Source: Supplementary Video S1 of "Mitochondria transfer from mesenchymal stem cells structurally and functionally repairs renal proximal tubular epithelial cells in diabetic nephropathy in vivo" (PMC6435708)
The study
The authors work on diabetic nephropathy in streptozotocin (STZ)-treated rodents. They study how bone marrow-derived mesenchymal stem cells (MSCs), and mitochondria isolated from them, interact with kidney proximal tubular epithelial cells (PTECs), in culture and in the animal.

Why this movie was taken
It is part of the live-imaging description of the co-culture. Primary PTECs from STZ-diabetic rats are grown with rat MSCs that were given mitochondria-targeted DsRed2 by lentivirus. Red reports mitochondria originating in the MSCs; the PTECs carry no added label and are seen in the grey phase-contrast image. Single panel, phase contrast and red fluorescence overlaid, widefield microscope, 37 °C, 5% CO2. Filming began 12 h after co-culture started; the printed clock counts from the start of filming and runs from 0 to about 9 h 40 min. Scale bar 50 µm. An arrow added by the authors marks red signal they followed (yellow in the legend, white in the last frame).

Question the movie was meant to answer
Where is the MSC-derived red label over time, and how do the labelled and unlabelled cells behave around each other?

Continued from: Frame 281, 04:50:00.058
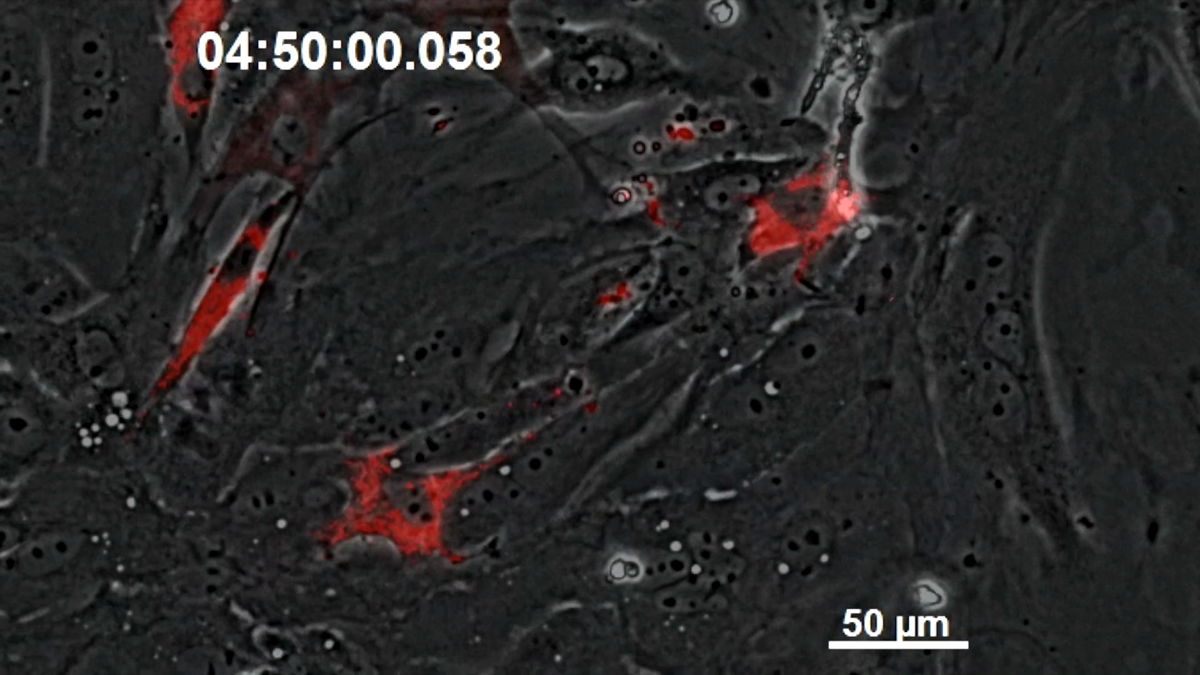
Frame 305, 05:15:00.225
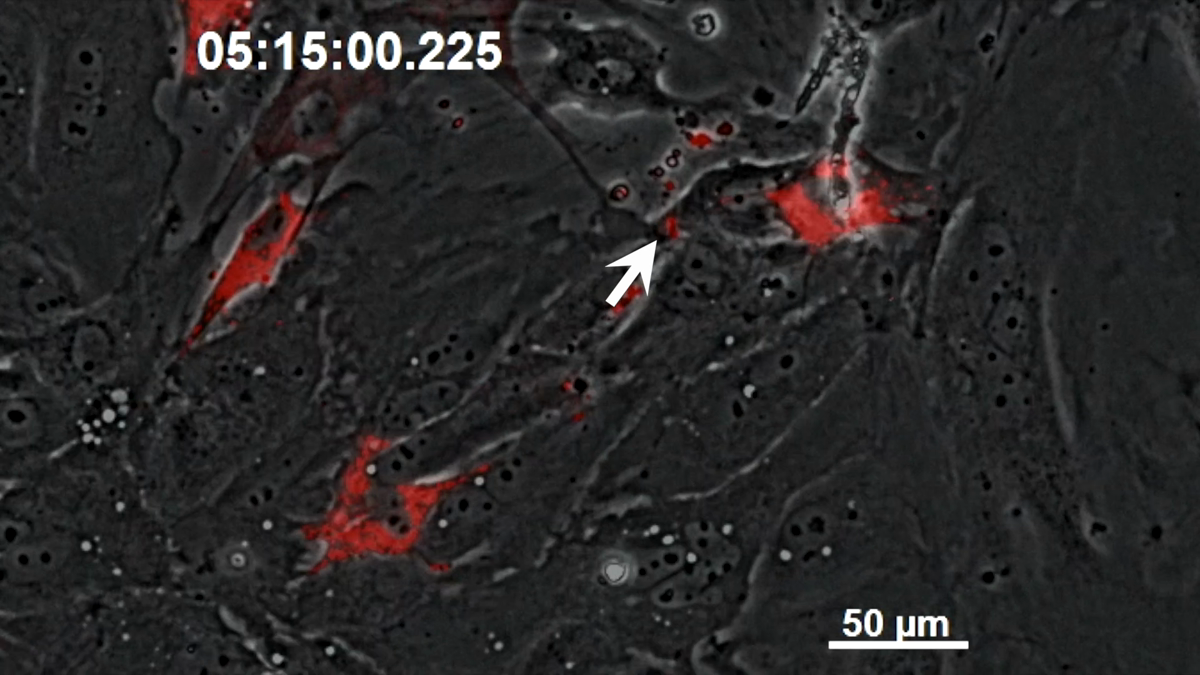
The shed mitochondria now form a discrete packet carried at an unlabelled cell's edge. The arrowed DsRed2 rod, a remnant of the lower MSC's torn process, shifts almost 10 µm while the adjacent ring vesicle hardly moves. By 5:15 it sits at the pointed end of the cell lying between it and the upper MSC, whose border has sharpened. That fits attachment or uptake, but the rod stays compact and widefield cannot place it inside.

The upper MSC sends a DsRed2-filled thread over this same cell's nuclear region by about 5:00. By 5:15 it has withdrawn, perhaps leaving a faint speck, while the MSC spreads past the beaded process on its other side. A second source of transfer is therefore possible.

The lower MSC's process shortens or empties, widening the gap to the beads to over 30 µm; contact was not restored. A blurred labelled body drifts through at 5:00, showing that floating material can also deliver label. The lower paired cell retracts its tail. The faint cells do not brighten.

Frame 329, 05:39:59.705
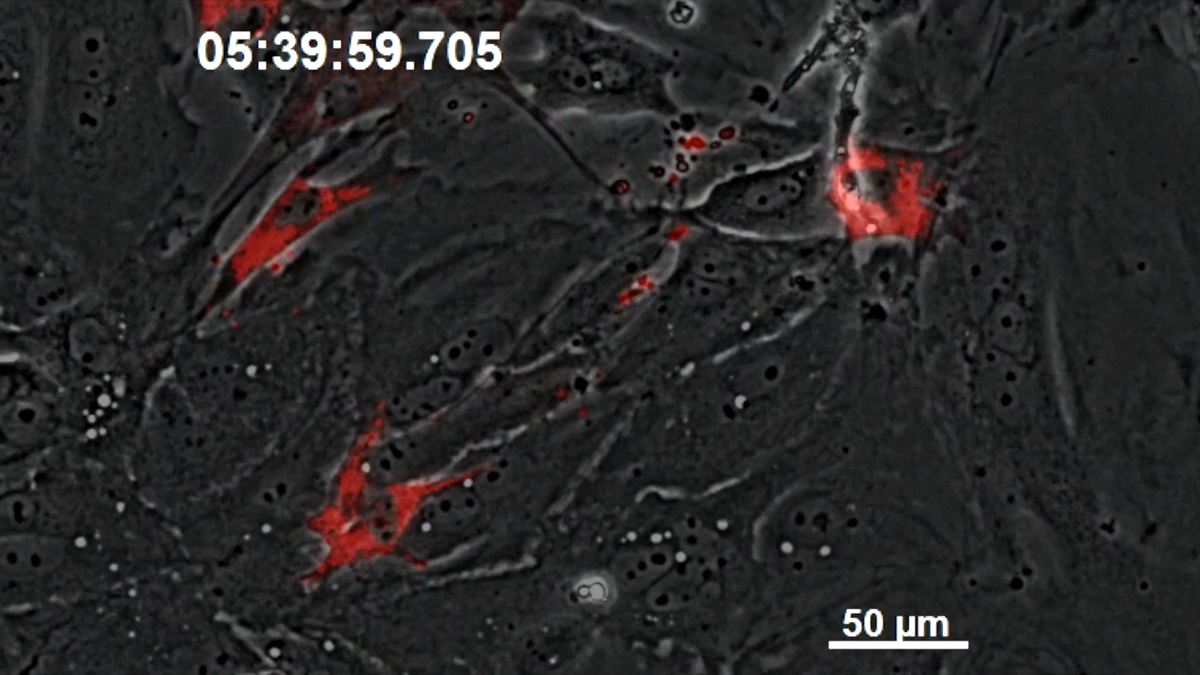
The arrowed mitochondrial packet stays put while its supposed carrier draws away, which weakens my reading that the unlabelled cell beside the upper MSC was moving it. As that cell's border brightens and its pointed end tapers, the DsRed2 rod tilts by about 5:25 and now lies just outside, in line with a narrow unlabelled cell or process below. The next DsRed2 clumps lie along this same structure and have shifted about 5 µm toward the rod. They could be inside a spindle-shaped neighbour or riding on its surface; neither has spread into a network.

The upper MSC pulls its rear off the unlabelled cell by some 20 µm and compacts, with a phase-bright ruffle on its lower side. It leaves no clear DsRed2 there, so its earlier overlap gives no evidence of delivery.

The lower paired cell reverses polarity: its tail retracts, leaving tiny specks, and by 5:35 a DsRed2-filled arm extends opposite. The lower MSC lengthens one arm without reaching its beads. The faint cells do not brighten.

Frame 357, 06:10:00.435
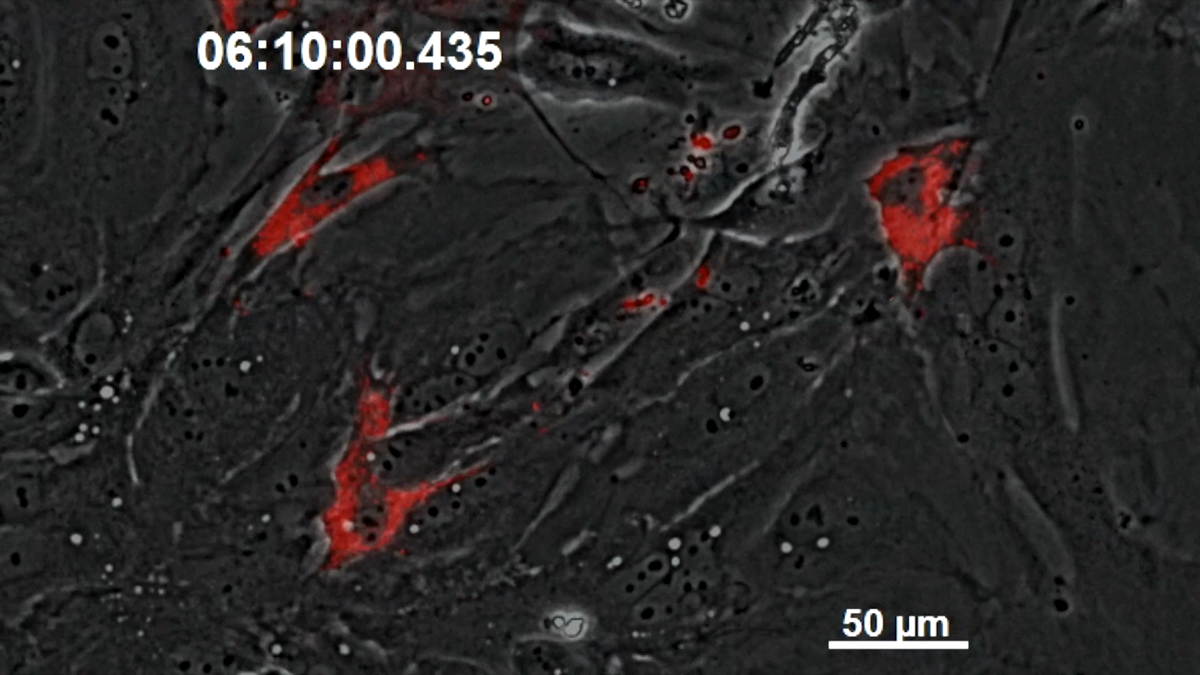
The arrowed mitochondrial packet moves in beside an unlabelled cell's nucleus, the strongest sign of uptake so far. Mostly between 5:50 and 6:00, the DsRed2 rod leaves the junction between cells and travels nearly 20 µm in all, stopping at the edge of a nucleus that hardly moves. It stays on the nucleus's side of a bright border, which advances past the old junction at the same time; the neighbouring clumps shift only about 5 µm on the other side, so my view that rod and clumps shared one structure was probably wrong. Such inward movement fits dynein-driven transport of internalised cargo, but rearward flow on the cell surface, or a push from the advancing neighbour, could also carry it. It stays compact, with no sign of joining the host's mitochondrial network.

The upper MSC breaks contact with the beaded process, opening a clear gap from about 6:00 as both draw apart; no DsRed2 remains in that process.

The lower MSC draws in its far corner and thickens one arm with mitochondria. Its nearest beads shift about 10 µm toward it, without contact. The faint cells do not clearly brighten.

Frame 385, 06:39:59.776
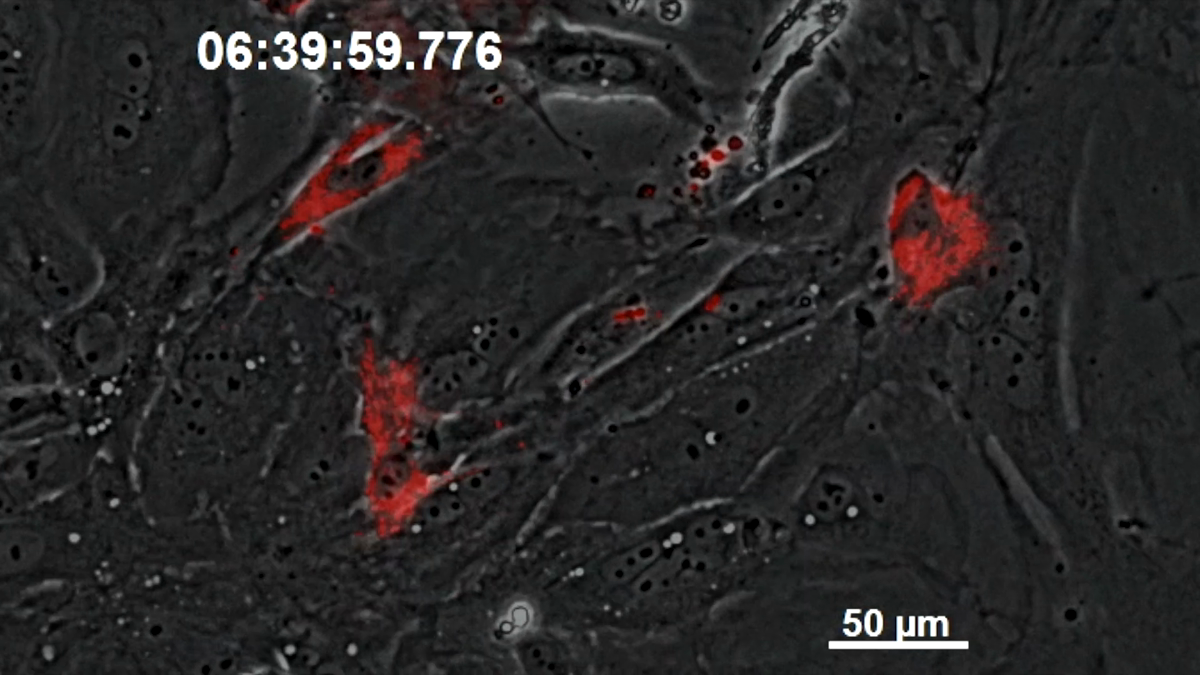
The arrowed mitochondrial packet now appears to travel with its presumed host. The DsRed2 rod and the unlabelled cell's nucleus beside it shift together by about 10 µm, while the clumps across the border move 5-7 µm another way, so the two sets probably have different carriers. This strengthens stable attachment or uptake, but the rod lies close to the cell's edge and stays compact, so integration is not shown.

The lower MSC reverses toward its upper arm. Its nucleus moves about 15 µm that way, its opposite edge retracts, and mitochondria spread into the broadening arm. A short side process nears the trail beads, but these also drift toward the MSC with the surrounding cells; about 15 µm still separates them.

The unlabelled cell below the vesicle cluster loses its bright rim and flattens, while the vesicles form a row of round DsRed2 spots, more like enclosed remnants than a network. The upper MSC rounds and moves farther from the beaded process. The faint cells do not clearly brighten.

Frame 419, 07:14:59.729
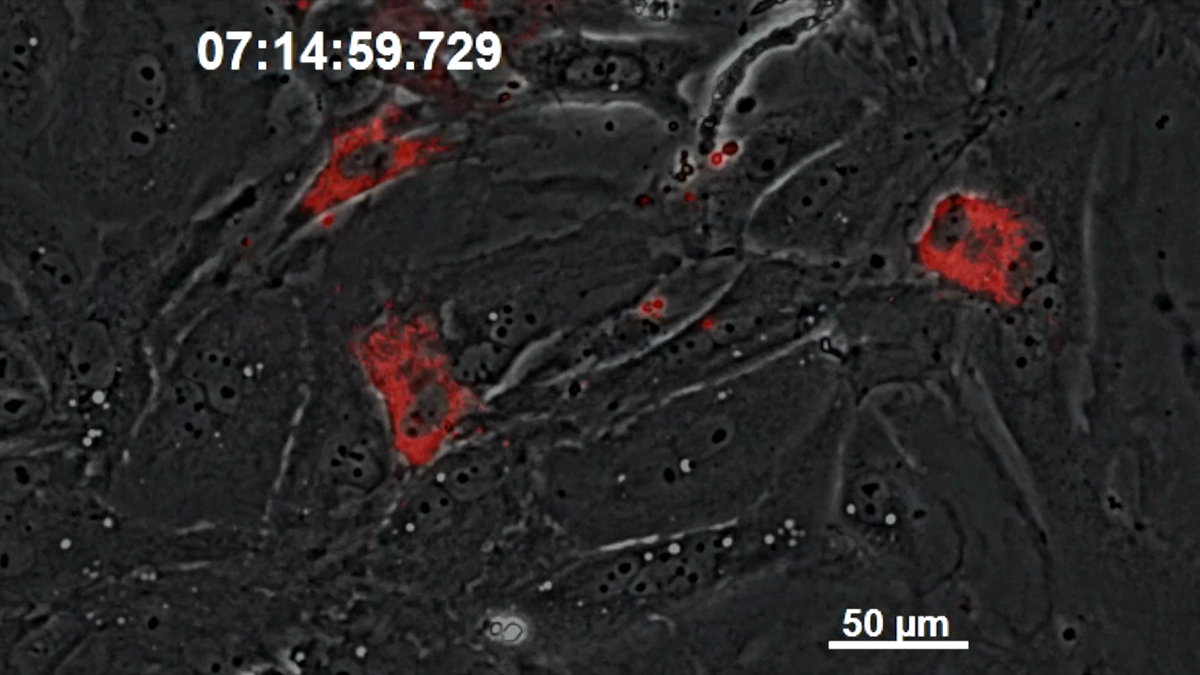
The shed mitochondria are condensing into round bodies, which looks more like enclosed remnants being processed than mitochondria joining a host's network. The arrowed DsRed2 rod moves another 7-8 µm, apparently keeping its place beside the unlabelled cell's nucleus, but shrinks to a dot. Across the border, the clumps round into two vesicle-like bodies as the cell over which they lie narrows and its edges brighten. Lysosomal breakdown, or swelling of uninternalised debris, could explain this. In the older vesicle cluster, DsRed2 becomes rim-like in some bodies, partly perhaps through phase or focus effects; by 6:50 the phase-bright beaded process reaches this cluster, making it another possible scavenger.

The lower MSC translocates: its nucleus advances about 25 µm, its rear retracts, and lacy mitochondria fill a broad front. Its side corner closes nearly all the gap to the nearest trail bead, so self-recovery is possible. The upper MSC moves about 15 µm away, nucleus rearward, leaving no visible DsRed2. The faint cells do not brighten.

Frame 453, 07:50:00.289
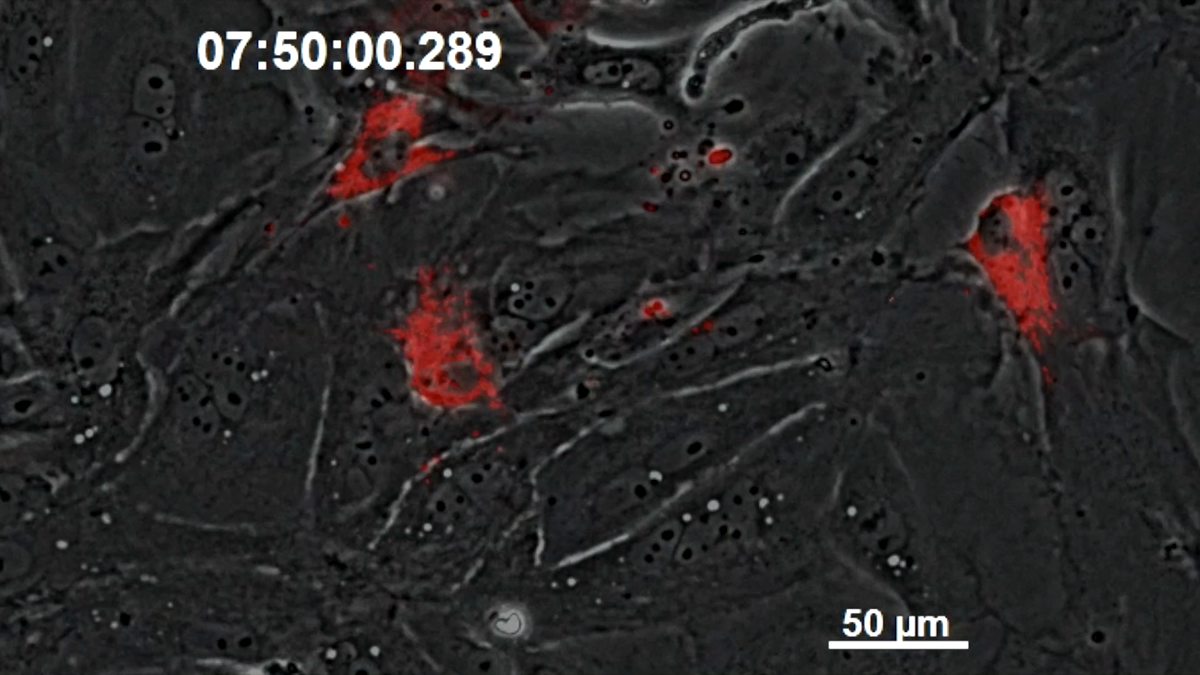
The arrowed mitochondrial packet divides beside its presumed host's nucleus instead of spreading through the cell. By 7:30 the dot becomes two unequal puncta, which barely move while the total DsRed2 falls by about a sixth from 7:15. Fission, separation of two cargoes or partial lysosomal breakdown fit; neither punctum forms a network. Across the border, the two clumps stay paired and hold their signal, so a general loss of focus or bleaching is unlikely to explain the decline.

The supposed scavenging process withdraws without most of its cargo. By 7:20 its tip has parted from a dark round body at the older vesicle cluster, and by 7:45 it has retracted another 9 µm or so. It leaves separate vesicles and one DsRed2 rod, formed as two adjacent labelled bodies joined at 7:15-7:20; the process was probably only touching them, though it may have dropped cargo.

The lower MSC advances about 15 µm, projecting mitochondrial strands ahead as its rear detaches by 7:35. Specks stay along a border behind it, so migration again sheds label rather than recovering it. A blurred labelled body beside it at 7:20 is gone by 7:25.

The upper MSC becomes wedge-shaped and sends DsRed2 into a new process. The lower paired cell withdraws a corner, leaving one spot outside. The faint cells do not brighten.

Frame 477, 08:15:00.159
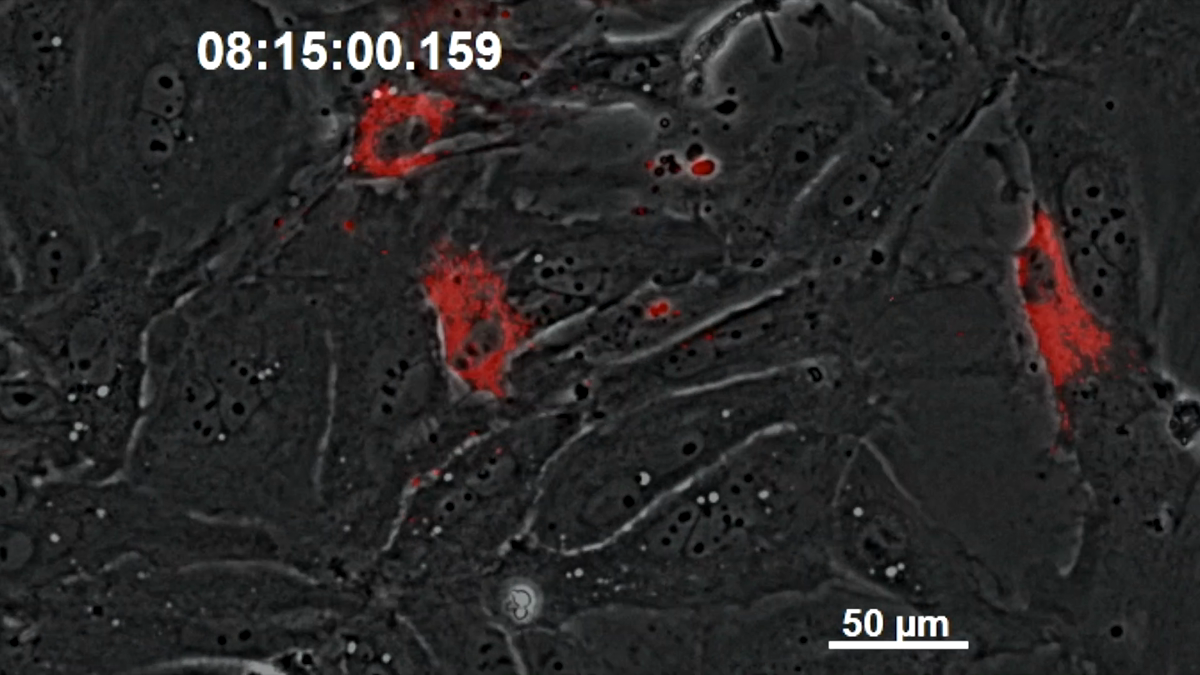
The packet the authors followed is separating into two puncta without joining its presumed host's mitochondria. As that unlabelled cell lengthens and its bright border extends, the smaller punctum draws away until about 10 µm separates the two; the larger stays by the nucleus. Together they lose about a third of their DsRed2, while the clumps across the border keep theirs. The loss is therefore particular to this packet: lysosomal breakdown, dispersal or a small local change of depth could cause it, but none shows working, integrated mitochondria.

The older vesicles draw closer together and their DsRed2 body rounds up, shifting about 7 µm toward them after the beaded process has gone. Another cell therefore probably holds or moves them, inside or on its surface.

The lower MSC keeps advancing: its nucleus moves about 15 µm toward the mitochondria-filled front, and one flank meets a spindle-shaped neighbour, while its shed specks stay behind. The upper MSC retracts a corner and becomes spindle-shaped, its nucleus moving about 20 µm without an obvious new trail. The lower paired cell compacts around its nucleus, leaving its spot stranded. The faint cells do not brighten.

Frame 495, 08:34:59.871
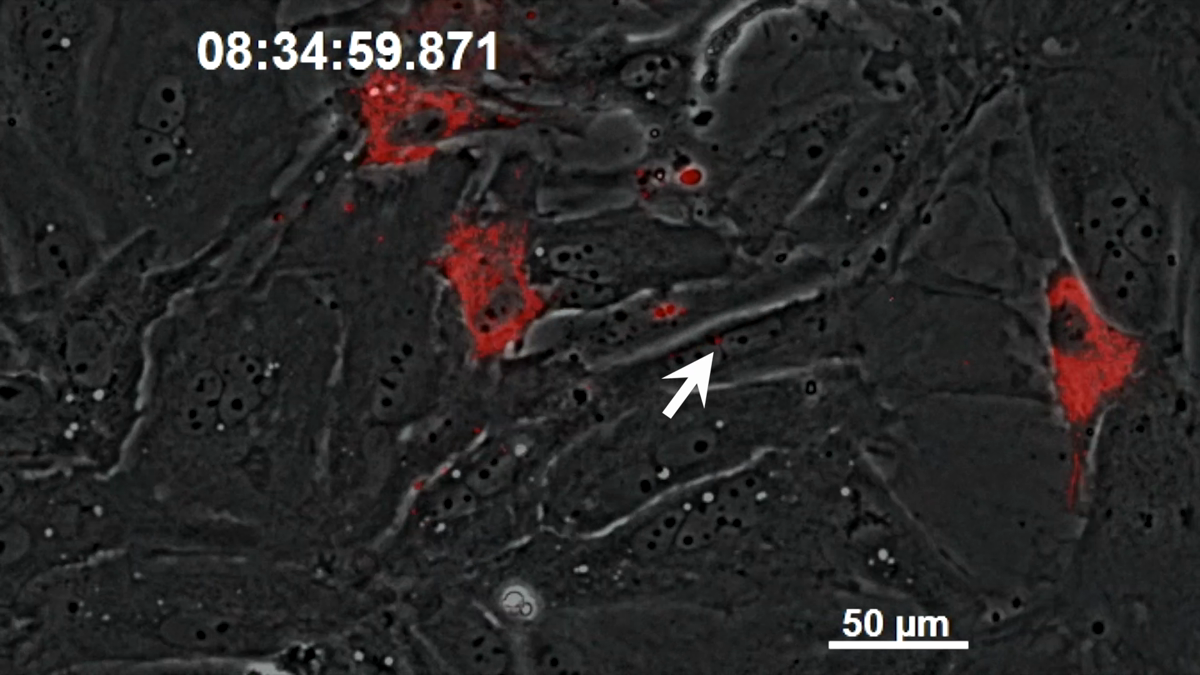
The transferred-looking material is dwindling beside an unlabelled cell's nucleus. The larger punctum stays put as one compact dot, now arrowed again, while the smaller moves away until the two lie about 17 µm apart, and fades. Together they lose about another third of their DsRed2 by 8:35, which fits continued lysosomal breakdown, DsRed2 loss or drift out of focus, but not a spreading, working network. The smaller punctum's steady course along the host suggests intracellular transport or surface flow; widefield cannot choose. Across the border, the lobed clumps elongate and shift only about 4 µm without dimming, so they still behave as a separate packet. In the older vesicle cluster, a stray DsRed2 speck closes on the group while the round body moves about 5 µm toward it; gathering by one host is likely, though inside and on the surface look alike.

The upper MSC moves about 20 µm, its nucleus toward the rear. It withdraws its labelled rear, leaving a phase-bright, label-free tail, and threads mitochondria into a thin leading process, mostly after 8:25. The lower MSC advances about 12 µm, draws in its rear spike by 8:30 and stays against the spindle-shaped neighbour without delivering visible label. The lower paired cell re-extends a labelled arm.

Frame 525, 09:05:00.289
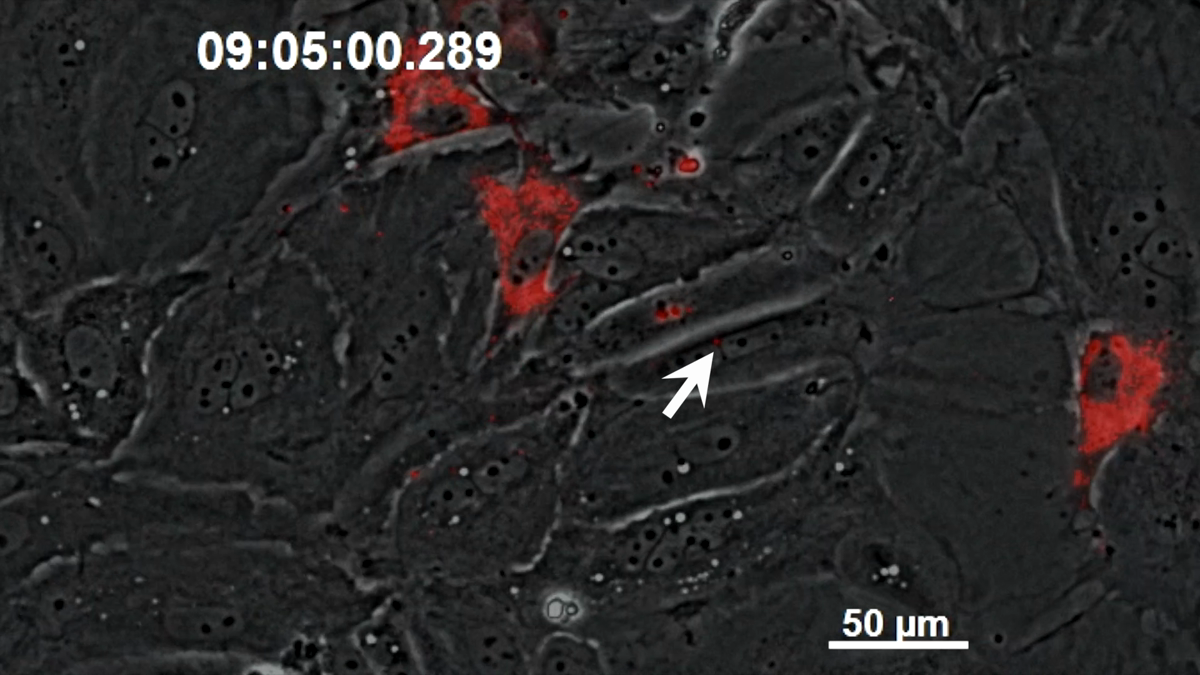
The MSCs keep migrating and still leave mitochondria at their rear, while the material already shed changes slowly. The lower MSC's nucleus advances about 20 µm and its mitochondria fan out through a broad front. Its rear peels off the spindle-shaped neighbour, leaving thin strands with a few DsRed2 specks, probably retraction fibres; the neighbour gains no visible label. From about 8:55 a faintly labelled strand from the lower paired cell's side reaches toward this front. Contact is possible, but both cells carry DsRed2, so exchange between them could not be seen.

The arrowed dot stays compact beside the unlabelled cell's nucleus and loses only about 15% of its DsRed2. That weakens rapid ongoing breakdown and fits a slow-clearing lysosomal remnant or adherent debris. The smaller punctum moves on until it lies about 25 µm from the dot and almost fades out. The lobed clumps also hold, and the older round body elongates and shifts only about 4 µm.

The upper MSC's nucleus moves about 20 µm in the same direction as before. The body broadens while the leading process shortens, its DsRed2 reduced to beads by 9:05, so that protrusion was probably unstable.

